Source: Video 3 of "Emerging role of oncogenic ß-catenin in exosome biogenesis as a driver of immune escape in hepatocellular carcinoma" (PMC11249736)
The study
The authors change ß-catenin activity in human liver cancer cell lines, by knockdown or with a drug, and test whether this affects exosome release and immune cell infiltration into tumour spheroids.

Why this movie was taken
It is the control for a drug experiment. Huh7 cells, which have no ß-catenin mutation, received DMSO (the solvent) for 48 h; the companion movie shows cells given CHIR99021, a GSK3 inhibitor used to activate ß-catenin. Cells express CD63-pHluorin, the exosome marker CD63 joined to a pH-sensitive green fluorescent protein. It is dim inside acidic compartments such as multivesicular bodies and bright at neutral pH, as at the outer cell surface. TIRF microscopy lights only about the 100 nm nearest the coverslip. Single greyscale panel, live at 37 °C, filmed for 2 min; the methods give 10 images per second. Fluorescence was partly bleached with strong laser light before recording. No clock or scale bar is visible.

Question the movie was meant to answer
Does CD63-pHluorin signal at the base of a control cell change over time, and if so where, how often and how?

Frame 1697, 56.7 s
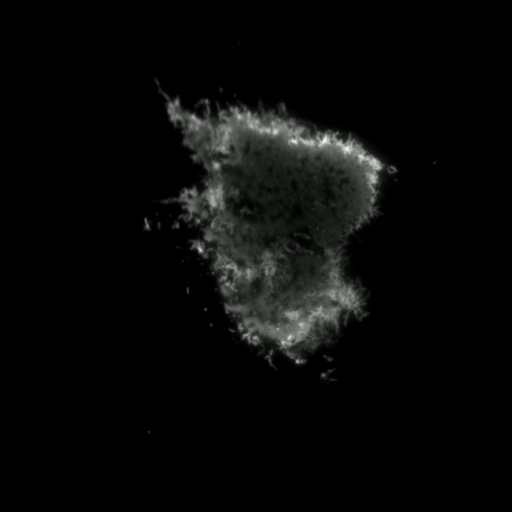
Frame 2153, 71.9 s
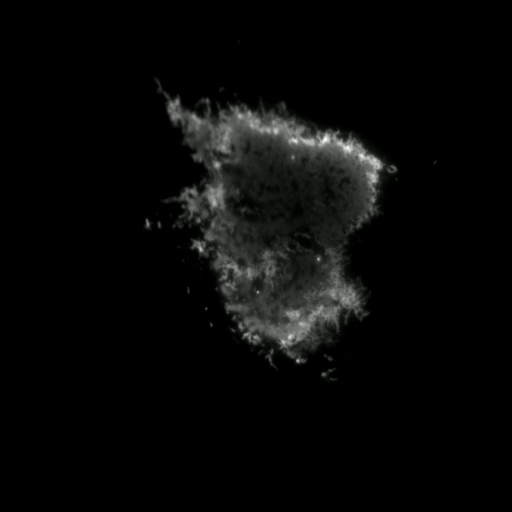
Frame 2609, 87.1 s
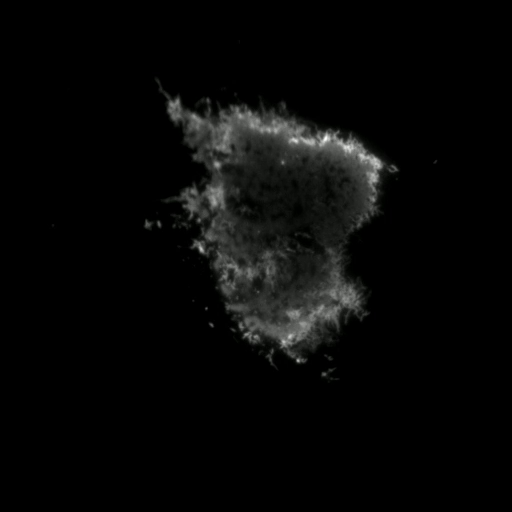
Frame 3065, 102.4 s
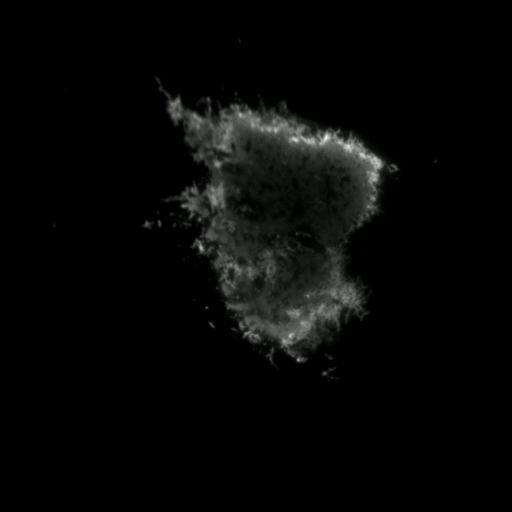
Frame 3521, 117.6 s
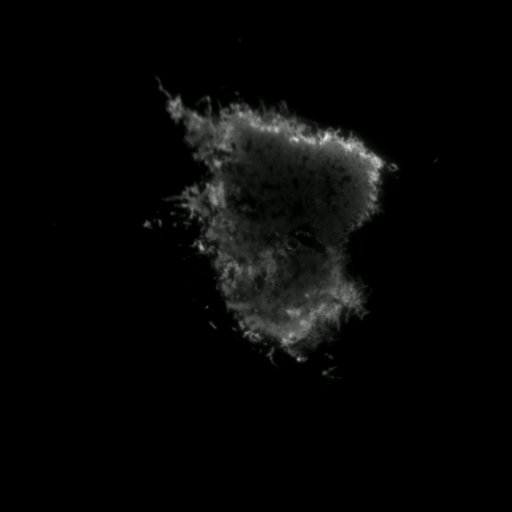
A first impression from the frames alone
One basal patch becomes active after about 70 s, after little activity in the first minute. The notes place flashes here at 70.2, 79.2, 81.2, 85.6 and 91.8 s. Earlier they list only isolated ones near this region, at 19.0 s and at 24.5 s on the margin. The sheets show separate nearby spots, for example at 71.9, 82.3 and 85.7 s, so most are neighbours and not one flickering object. A very faint spot may already sit here at 54.9-61.7 s. Whole-cell timing looked random, but a local burst would be averaged out in that test. A carrier cluster arriving on a microtubule, or a cortical actin patch becoming permissive, could switch on release locally for about 20 s. Chance clustering and easier detection as the background dims are the alternatives.

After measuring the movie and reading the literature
Three close release flashes, probably a chance cluster
In one control liver cancer cell, three bright release flashes appeared about a micrometre apart within 15 seconds in a spot that had been quiet for 70 seconds, but shuffling the times of this cell's flashes often gives a trio this tight, so this one patch gives no good sign of being specially switched on.

The first reader proposed that one patch of the basal membrane of a control Huh7 cell switches on after 70 s. Tests needed for a cause (labelled microtubules or actin, a pH-insensitive CD63 tag, more Huh7 control cells) could not be run, and the tests of local timing that could be run do not single out the patch.

Seen: 3 of the 5 listed flashes. Sudden, spot-like flashes appear at 70.0, 79.0 and 85.4 s, each fading over seconds, at three sites about 1.0-1.4 um apart (scale from Fig 3m). They look like ordinary CD63-pHluorin fusion events. The onsets at 81.0 and 91.6 s lie about 5 um to the left; what remains in the patch near 91.8 s is the fading third flash.

The patch really was quiet for bright events in the first minute, and the falling background does not explain it. Synthetic flashes were recovered equally well in every period, 95-98% at amplitude 50 and 100% at 85; the real ones measured 85-137.

Quiet followed by three events is nevertheless weak evidence for switching. Release sites in this cell are unevenly spread, as the authors' dot map shows. A scan over places and windows, with times shuffled among sites, gives p = 0.28, 0.71 and 0.97 for three brightness cuts. A triplet this tight appears somewhere in 38-59% of shuffles; in Video 2 such triplets occur at chance rate.

Results against the chance reading: the patch tested alone gives p = 0.038, but it was picked for looking clustered. The cell has three tight triplets among its brightest flashes, against 0.54 expected (p = 0.036; p = 0.10 for the larger set). Across the cell, bright neighbours are also closer in time than expected: 21 pairs against 10.1, family-wise p = 0.026. This persists without the reported patch (p = 0.008) and weakens without a lower region active mainly at 15-55 s (p = 0.09). With both removed, p = 0.37, but few events remain. Neither HepG2 movie shows such clustering (0 of 2), and the CHIR99021 movie has too few events. It is a lead from one cell.

The paper counts events and maps positions, apparently including these, without times. The nearest known result opened is spatial hotspots of post-Golgi exocytosis at focal adhesions (PMC6605799). A timed local burst of CD63 release was not found in the passages read, and this case does not establish one.

Verdict: three real flashes, overcounted as five, most likely grouped by chance.

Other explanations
1. Local switching on for tens of seconds (carrier group or permissive cortex), about 20%. The test that would identify a mechanism (labelled microtubules or actin, pH-insensitive CD63) cannot be run here. For: whole-cell Knox test, margin flicker removed, amplitude >60: 21 pairs within 20 px/25 s against 10.1 expected, p = 0.0017 over 12 scales; corrected p = 0.003-0.07 for cuts 40-100; family-wise over 8 cuts and 12 scales p = 0.026. Without A/B/C it still holds (p = 0.008), so it does not rest on this patch. Against: most comes from one lower region (x255-295, y>290: 15.4, 24.6, 31.6, 34.6, 41.2, 44.8, 54.0, 69.8 s); without it p = 0.09, without both p = 0.37, though with only 17 events left, so low power. Cuts 20 and 30 give p = 0.07 and 0.11. Absent in Videos 1 and 2.
2. Easier detection as background dims: rejected for bright flashes by injection.
3. One object flickering or fusing repeatedly: disfavoured; three positions about 1 um apart, remnants persist. Repeated flashes at x about 242 (81.0, 91.6, perhaps 97.4 s) are elsewhere.
4. Drift or splice artefact: disfavoured.

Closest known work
Nearest opened: PMC6605799 (passages): exocytosis occurs at hotspots near focal adhesions while other zones are silent, with TIRF in HeLa cells. Same: local concentration of release. Differs: RAB6 post-Golgi cargo, and spatial hotspots rather than timed bursts. What would be left as new is a timed local burst of CD63 release, which this case does not establish.
PMC5839777 (keyword search in the paper): CD63-pHluorin MVB fusion imaging, the method's origin; no passage on spatial clusters or bursts returned.
PMC11605659 (passages): CD63 compartment release in beta-cells is non-peripheral; no timed local bursts in the passages read.
PMC6080937 (passages): CD63-pHluorin release after Ca2+; no local-burst passage returned.
PMC10883806 (passages): preferential exocytosis sites for virus particles, linked to microtubule layout; different cargo.
PMC12393827 (search abstract only): liprin-alpha1 localises insulin granule fusion.

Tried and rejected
First injection test was mis-timed (profile began before the flash) and returned almost no hits; corrected in a check. The loose detector gave 293 candidates, many of them weak and at the margin, so Gaussian-fit, amplitude and noise cuts were added. A repeatedly flickering margin site at (275,211) was removed; before removal the >60 Knox result was similar (p = 0.0013). Video 2 had no fit file at first and was rerun. Knox significance fell when weaker events were included (amplitude >30: corrected p = 0.11). Median amplitude of strong events fell from 103 (0-40 s) to about 65 later, unexplained. Amplitudes are 8-bit display units and not comparable between movies. Only every sixth file frame was available.

